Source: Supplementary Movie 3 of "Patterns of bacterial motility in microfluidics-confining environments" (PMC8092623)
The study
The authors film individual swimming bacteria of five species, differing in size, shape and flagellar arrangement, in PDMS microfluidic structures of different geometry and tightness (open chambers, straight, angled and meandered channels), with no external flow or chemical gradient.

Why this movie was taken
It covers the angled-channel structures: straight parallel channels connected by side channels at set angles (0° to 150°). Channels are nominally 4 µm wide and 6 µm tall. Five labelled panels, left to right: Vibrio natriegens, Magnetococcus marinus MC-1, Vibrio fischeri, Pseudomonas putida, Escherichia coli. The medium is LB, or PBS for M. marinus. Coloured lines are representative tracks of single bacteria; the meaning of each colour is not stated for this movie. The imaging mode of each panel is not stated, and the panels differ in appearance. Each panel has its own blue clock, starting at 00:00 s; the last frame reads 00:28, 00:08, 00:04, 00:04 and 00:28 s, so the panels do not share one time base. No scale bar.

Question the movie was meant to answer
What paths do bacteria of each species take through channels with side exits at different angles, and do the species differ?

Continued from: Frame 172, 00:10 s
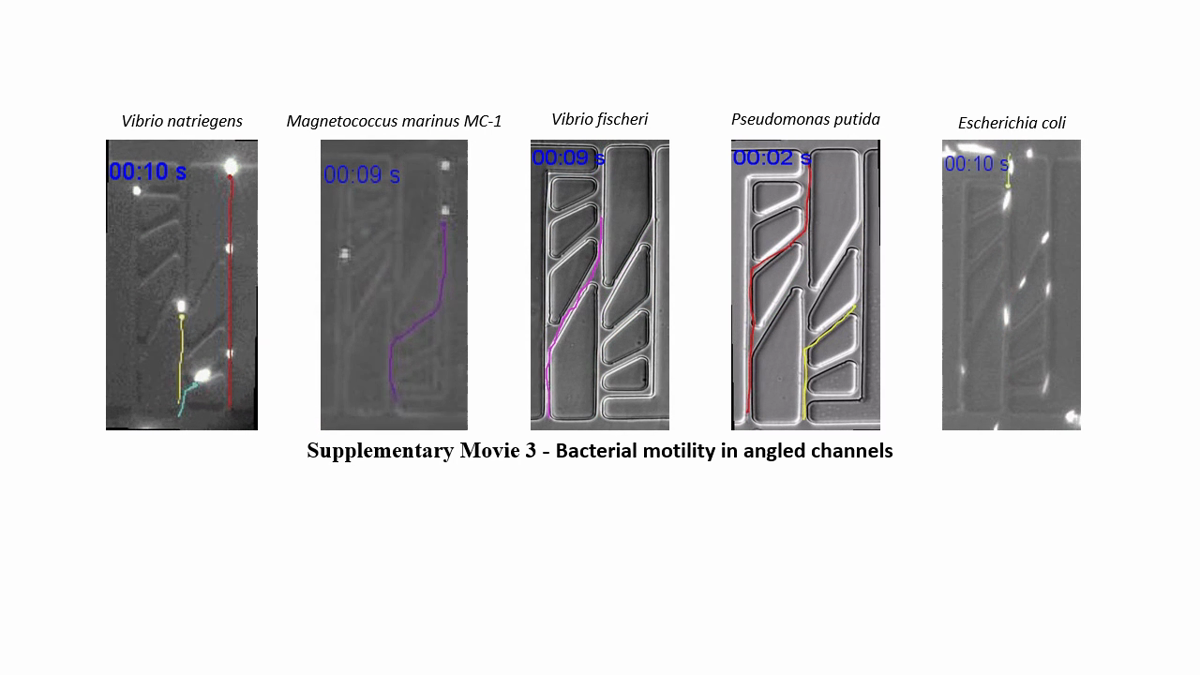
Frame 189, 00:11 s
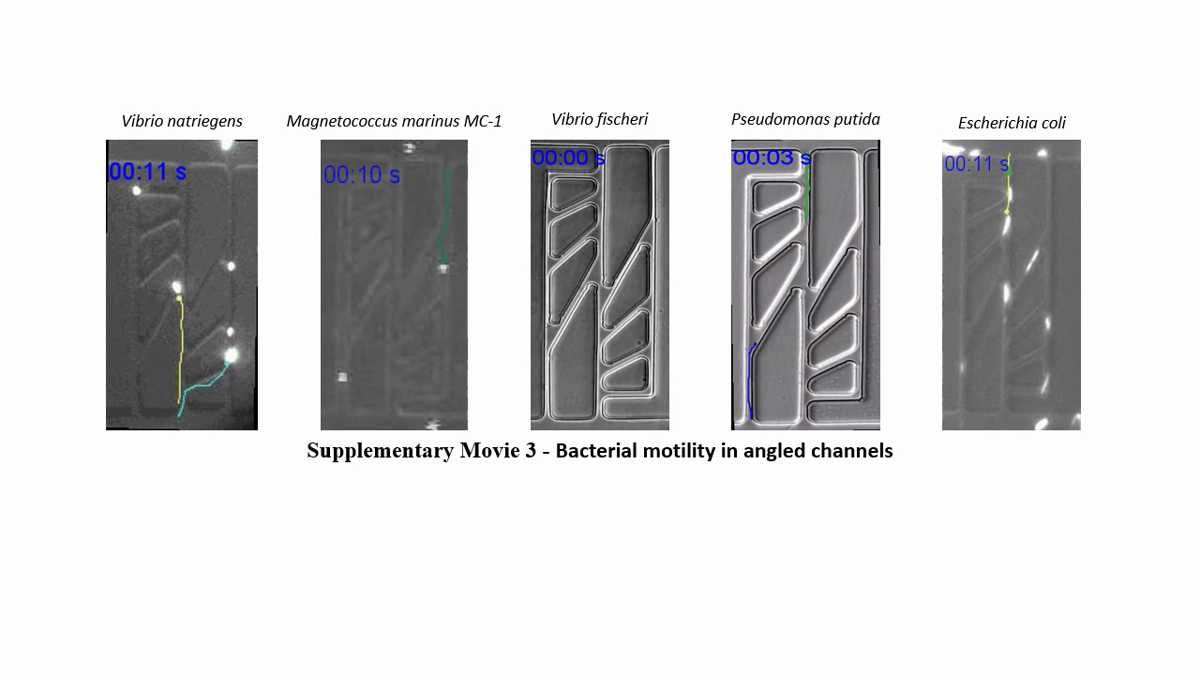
*M. marinus* can reverse inside a straight channel, with no corner or visible partner to turn it. In one outer channel a cell climbing toward the clock end stops beside a side opening and within a few frames swims back the way it came, at nearly its former speed. Thrust along a wall cannot do this, so the cell body or its flagellar drive must have reoriented, perhaps on touching the opening's edge. In the other outer channel, two cells meet head-on and apparently slip past each other: their images merge, then separate with the faster cell still heading for the clock end and the slower, now tracked, swimming away from it. Retained speeds favour passing over rebound. The tracked cell then dips into the mouth of a forward-leaning passage but returns to its channel, so even a shallow exit can be sampled and declined.

One *V. natriegens* completes its passage into an outer channel, while two others there creep toward each other. In *E. coli*, two unmarked rods enter the same shallow passage from opposite ends and lie end to end along it, beginning to pass. The cell that reversed keeps swimming toward the clock end, and a tracked newcomer approaches it.

The *P. putida* cell follows its forward exit to the end. A *V. fischeri* different from the one that doubled back runs from the outer channel through a shallow passage to the clock end. That clip's clock has now restarted, so repeated routes may not be independent evidence.

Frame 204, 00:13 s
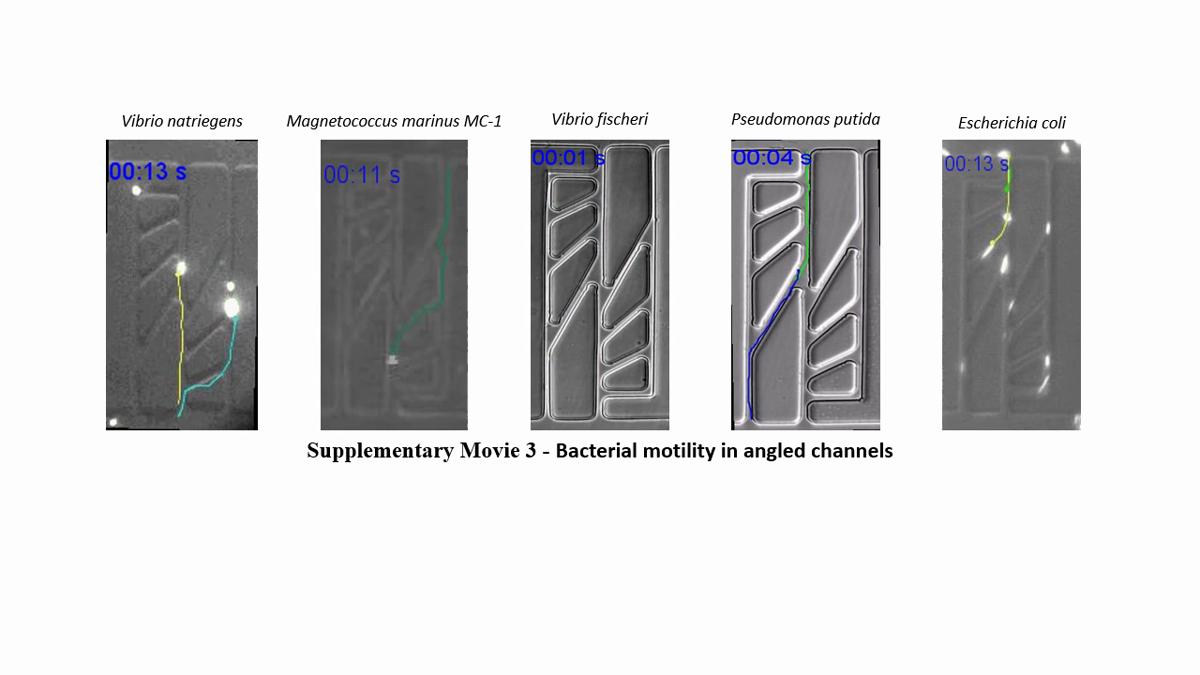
Two *E. coli* swap ends of one side passage: the rods that lay end to end in the shallow passage separate, one emerging into the outer channel and the other into the central channel. Long cells can therefore pass each other even inside a connecting passage, probably by sliding along opposite walls. The tracked leader then leaves the central channel for another forward-leaning passage, turning only slightly, just before the cell that had reversed would have met it. The tracked follower reaches the mouth of a more transverse exit and slows. Whether flagellar unbundling helped any of these turns cannot be seen.

The tracked *M. marinus* passes its shallowest exit, takes a later, more transverse forward passage and reaches the central channel without a visible stop. Exit angle alone therefore does not determine its choice; the earlier jog may have altered its wall contact.

In *V. natriegens*, the cell leaving the passage turns toward the clock end and catches a slower cell, their images merging, while a third approaches head-on. Crowding may soon slow them, but nothing has blocked yet.

*P. putida* appears to repeat the earlier junction meeting, supporting a replay rather than new evidence. *V. fischeri* shows no identifiable swimmer.

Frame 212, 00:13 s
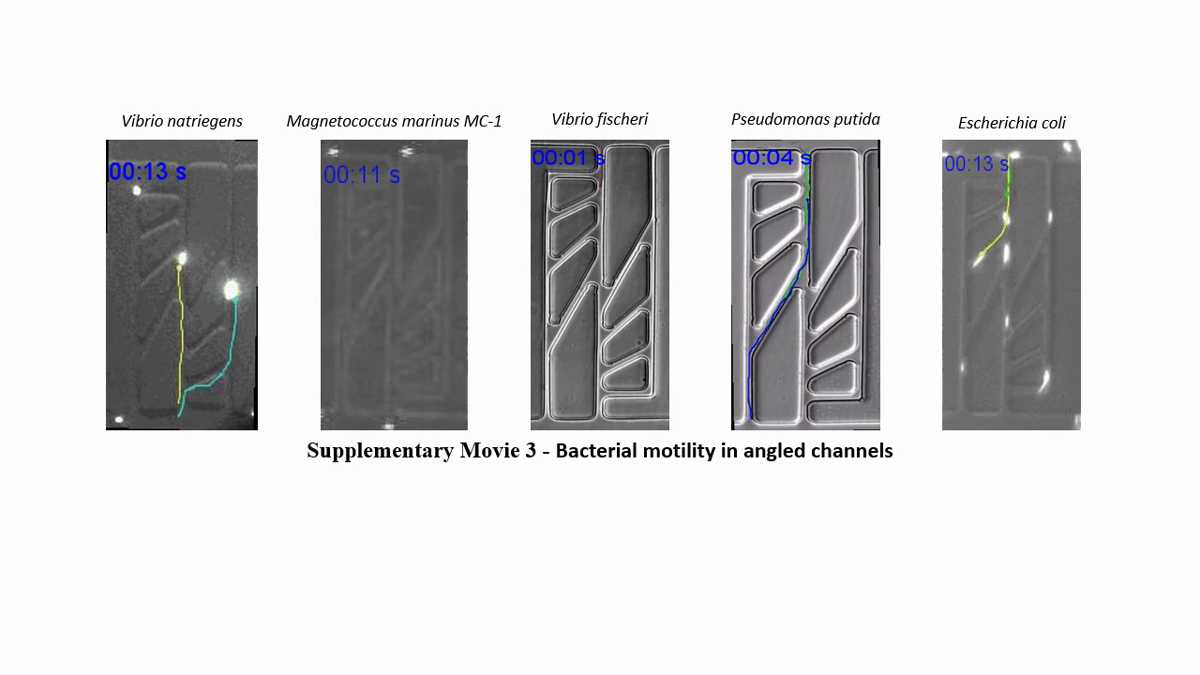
Three *V. natriegens* now converge in one outer channel without blocking it. The small cell approaching head-on merges into the bright image of the pair, which still advances slightly toward the clock end. Slow, lengthwise squeezing past is plausible, but glare hides whether the cells touch or which one leads. The tracked cell in the central channel also creeps forward, so its slow progress does not require crowding.

The tracked *M. marinus* picks up pace after its exit and runs straight out of the central channel. Another comes round the clock-end corner and crosses the end passage toward an oncoming cell; sustained thrust along the wall would suffice for this.

The leading *E. coli* slides further along its shallow passage. Its follower stays just beyond a transverse exit, while the cell that reversed earlier comes up the channel toward it head-on.

The *P. putida* pair exchanges routes at the passage exactly as on the previous run of its clock, so this is a repeat. *V. fischeri* still shows no identifiable swimmer.

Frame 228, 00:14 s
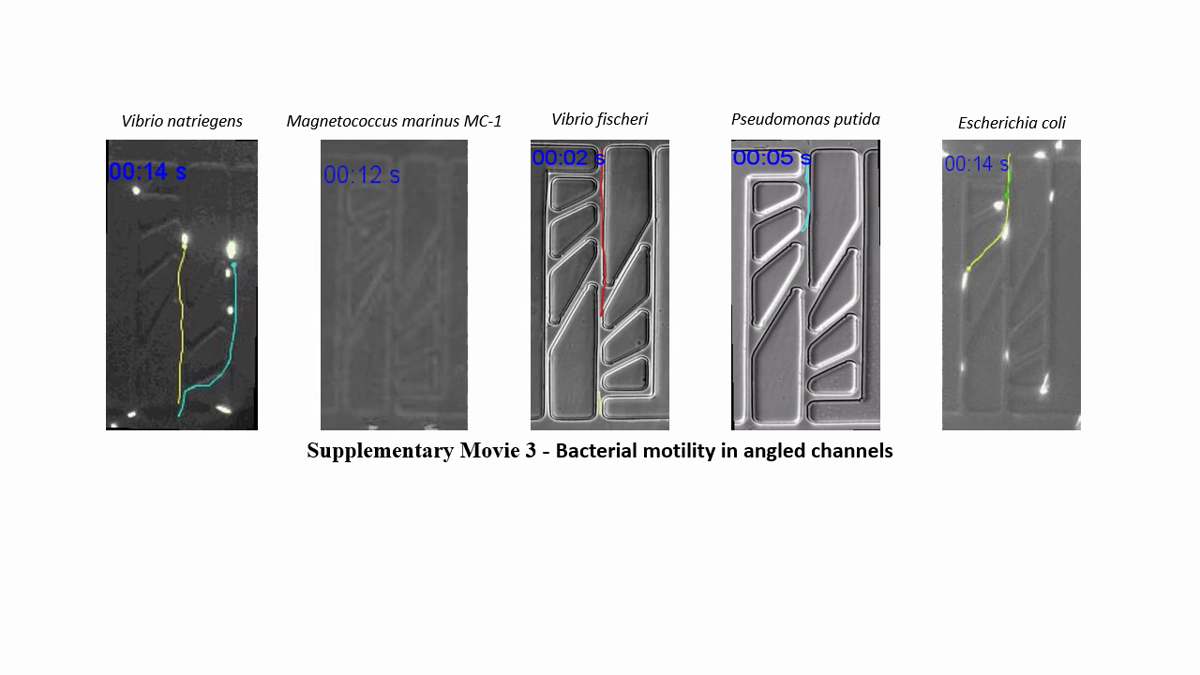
Three *V. natriegens* now disentangle in the outer channel, which shows that they could squeeze past each other. The bright cell keeps going toward the clock end and the slower cell it caught now trails behind it, so it has overtaken that cell in the channel. The third emerges behind both and draws away in the opposite direction. A channel this narrow therefore allows overtaking as well as two-way traffic. The tracked cell in the central channel keeps its slow, straight course.

In *E. coli*, the leader completes the shallow passage, meets the outer wall and swings lengthwise along the outer channel, keeping its overall heading. Sliding along the wall would be enough, with no tumble required. The follower backs up by most of a cell length as the oncoming rod closes in, then turns into the transverse, forward-leaning exit it had just passed. Contact or the flow from the approaching rod may have pushed it, or its own motors may have reversed.

*M. marinus* cells cross only the end passages, leaving the channels empty. The straight *V. fischeri* run past the junction and the new *P. putida* track both resemble earlier routes, so they are probably replayed, not independent.

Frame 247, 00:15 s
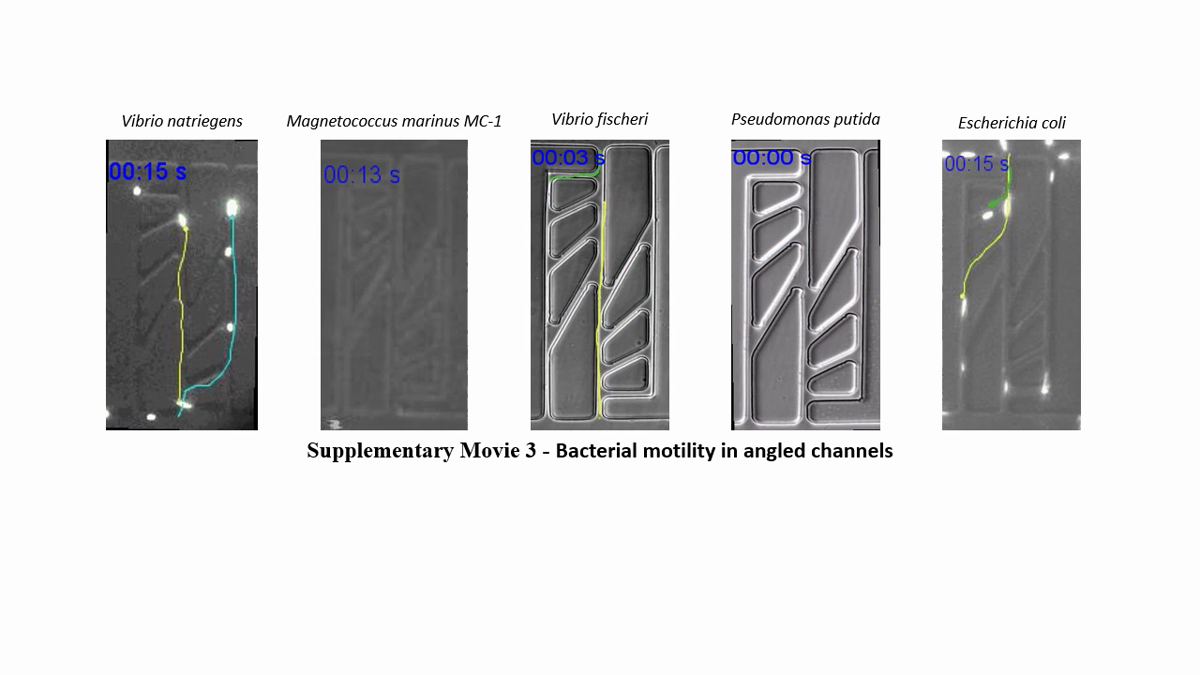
Two *E. coli* entering by the same channel have now taken different exits. The leader keeps sliding along the outer channel, while the tracked follower moves slowly down its earlier, more transverse but still forward-leaning passage. With the follower out of the way, the rod coming up the central channel advances past the exit's mouth toward the clock end, so the turn resolved a head-on meeting.

The three *V. natriegens* have separated clearly: two continue toward the clock end and one recedes. The bright one moves about twice as far as the cell it overtook. The tracked cell in the central channel veers slightly at a side opening without committing, while a long rod swims along the end passage to the channel mouth, nearly as fast as the bright cell and about twice as fast as the others.

*M. marinus* crosses only the end passage. *P. putida* completes its transverse exit before its clock restarts, and *V. fischeri* again shows a straight run and a sharp end turn, both consistent with replay.

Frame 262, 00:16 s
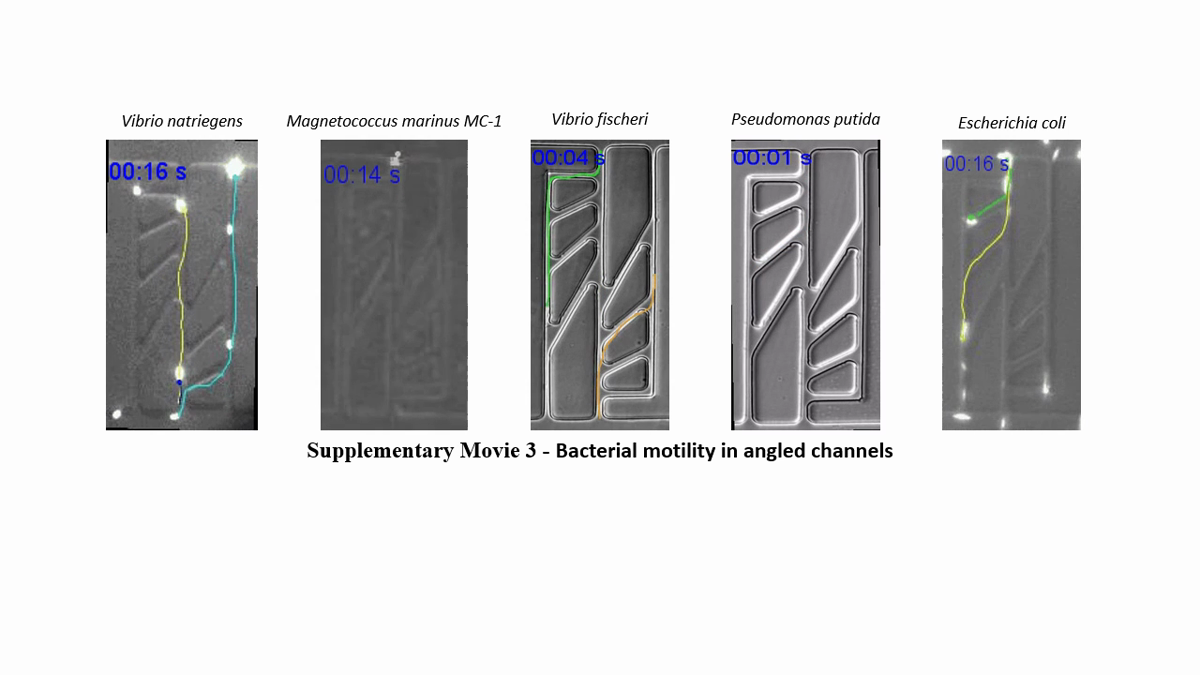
A *V. natriegens* rod now turns about 90° out of the end passage into the central channel and lies lengthwise there, as sliding along the corner wall would produce. Over the turn it falls somewhat behind the bright cell reaching the clock end of the outer channel, but it picks up pace once it lies along the walls. The other two outer-channel cells continue apart, and the tracked cell ahead keeps creeping straight, having declined its side opening.

Two *M. marinus* follow one another along the clock-end passage but separate: the first passes the central channel's mouth, while the second slows there and begins turning in. A small difference in wall contact could decide this.

Both *E. coli* that left the central channel are now at the outer channel's side. The follower has crossed its transverse exit to the outer wall, and the leader moves steadily ahead. The rod that met the follower is close to the clock-end mouth.

*V. fischeri* repeats its known corner turn and forward exit, consistent with replay; *P. putida* shows no identifiable swimmer.

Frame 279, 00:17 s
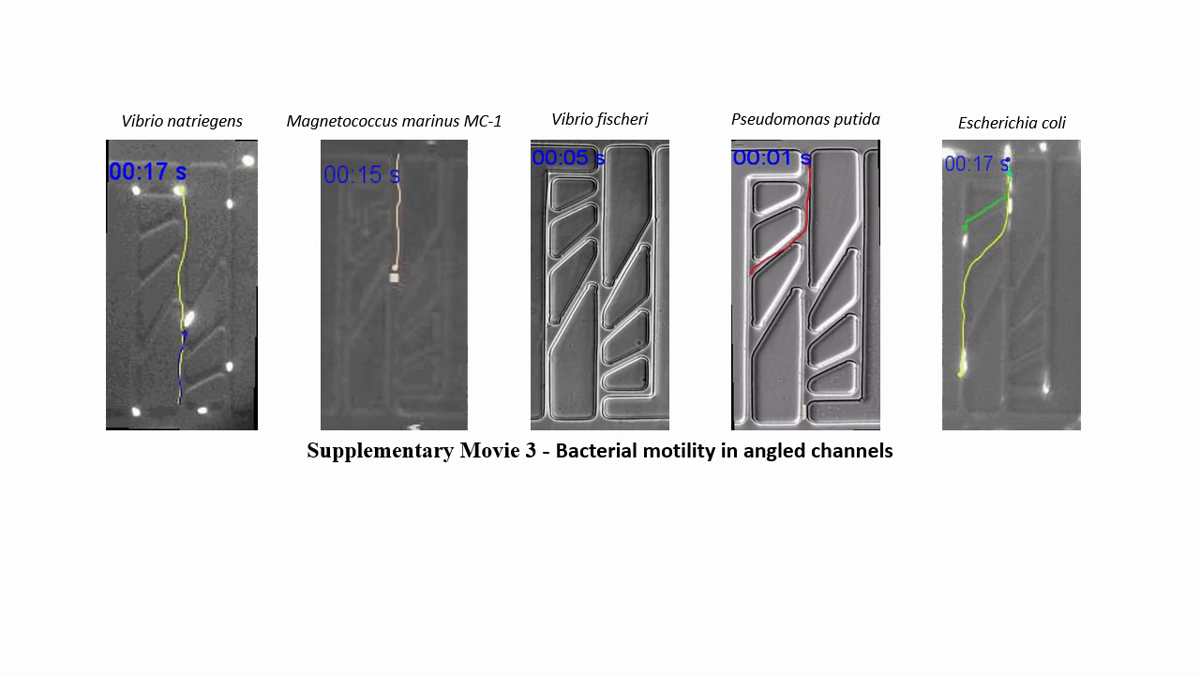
The *V. natriegens* rod that entered the central channel now outruns its remaining neighbours. It travels about four times as far as the tracked cell ahead, which slows as it reaches the channel's end, and two to two and a half times as far as the pair in the outer channel, and it begins tilting at a side opening. Speed therefore depends on the individual cell, perhaps its thrust or wall friction, as well as on the channel. In the outer channel the bright cell leaves, and the other two keep moving apart.

The *M. marinus* cell that slowed at the mouth has turned in and runs down the central channel to the junction, passing the earlier openings almost without deviating. The corner redirected it without any lasting loss of propulsion.

In *E. coli*, the follower emerges at the outer wall and aligns lengthwise, heading the same way as the leader, so two different exits have brought them back onto one route. The rods held in the far-end corner of the opposite outer channel have not left it.

*V. fischeri* and *P. putida* again trace familiar routes, consistent with replay.

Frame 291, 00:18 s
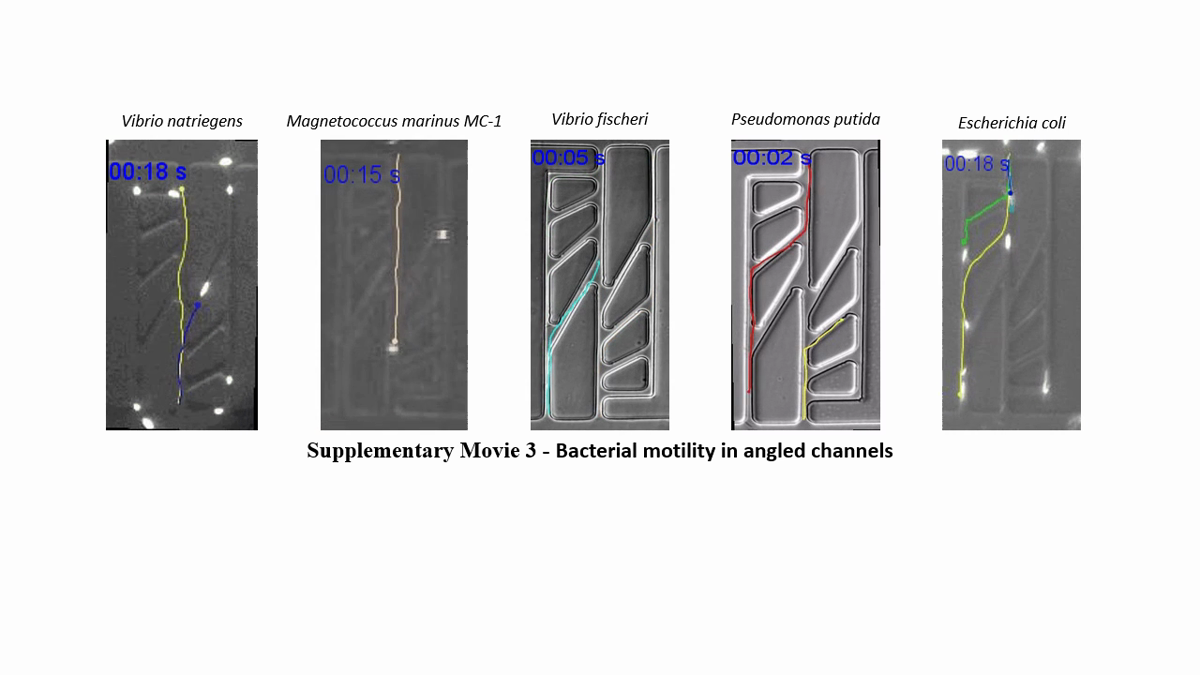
The *V. natriegens* rod now commits to a side exit: its tilt becomes a turn into a shallow, forward-leaning passage, and it swims up it without stopping. The slower cell ahead passed the same kind of opening, so cells of one species split here, probably according to which wall each follows. That slower cell has reached the channel's end and turned crosswise into the mouth of the transverse passage, where it makes almost no headway. At the passage's other end sits the cell that has been held in the outer corner.

The tracked *M. marinus* stays straight, running through the junction and well down the central channel. Another enters the outer channel from the clock-end passage and runs parallel to it at slightly higher speed. Both keep a steady pace, as expected of continuous flagellar thrust.

In *E. coli*, the bright image at the leader's tip resolves into two rods: the leader continues outward while the other recedes, probably two opposed cells sliding past each other. The follower advances along the wall, and newly tracked cells enter the central channel behind them. The rods in the far-end corner of the opposite outer channel still do not move.

*V. fischeri* and *P. putida* repeat known routes.

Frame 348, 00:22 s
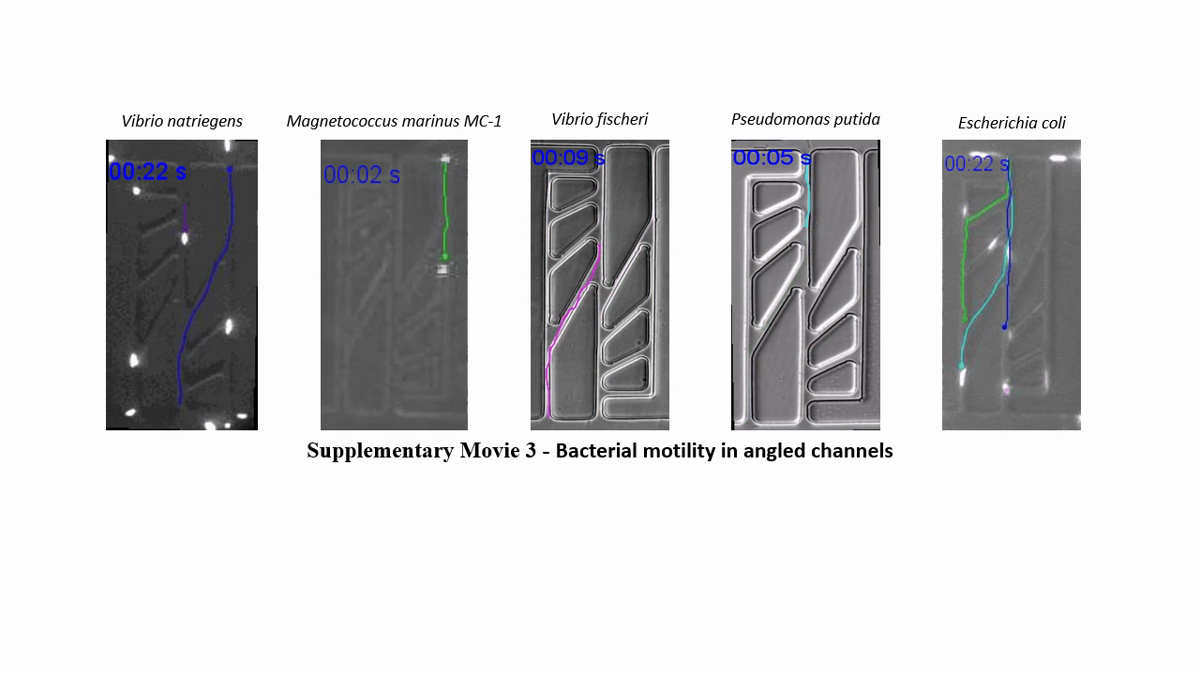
The *V. natriegens* rod completes its lane change: it slides through the shallow passage, realigns along the outer channel and reaches the clock end without reversing. The slow cell does the opposite. It backs out of the transverse passage it had nosed into and swims down the central channel, back along its earlier path, so a cell of this species can also turn round inside the maze.

In *E. coli*, two cells entering the central channel together split. One passes both exits used by the earlier pair and takes the next, still shallower passage, reaching the outer channel ahead of the earlier follower; the other swims straight on. Two rods also come up the outer channel past that follower: one turns into the leader's passage toward the central channel, and one continues to the clock-end corner. On the opposite side, one of the rods held in the far-end corner works free, crosses the transverse passage and stops at the central channel, while another stays. A tight corner thus detains these cells without always trapping them. Small differences in wall contact or flagellar reorientation probably decide each route.

*M. marinus* completes its run down the central channel before its clock restarts. Its opening routes then repeat, as do familiar *V. fischeri* and *P. putida* routes, so none counts as independent evidence.

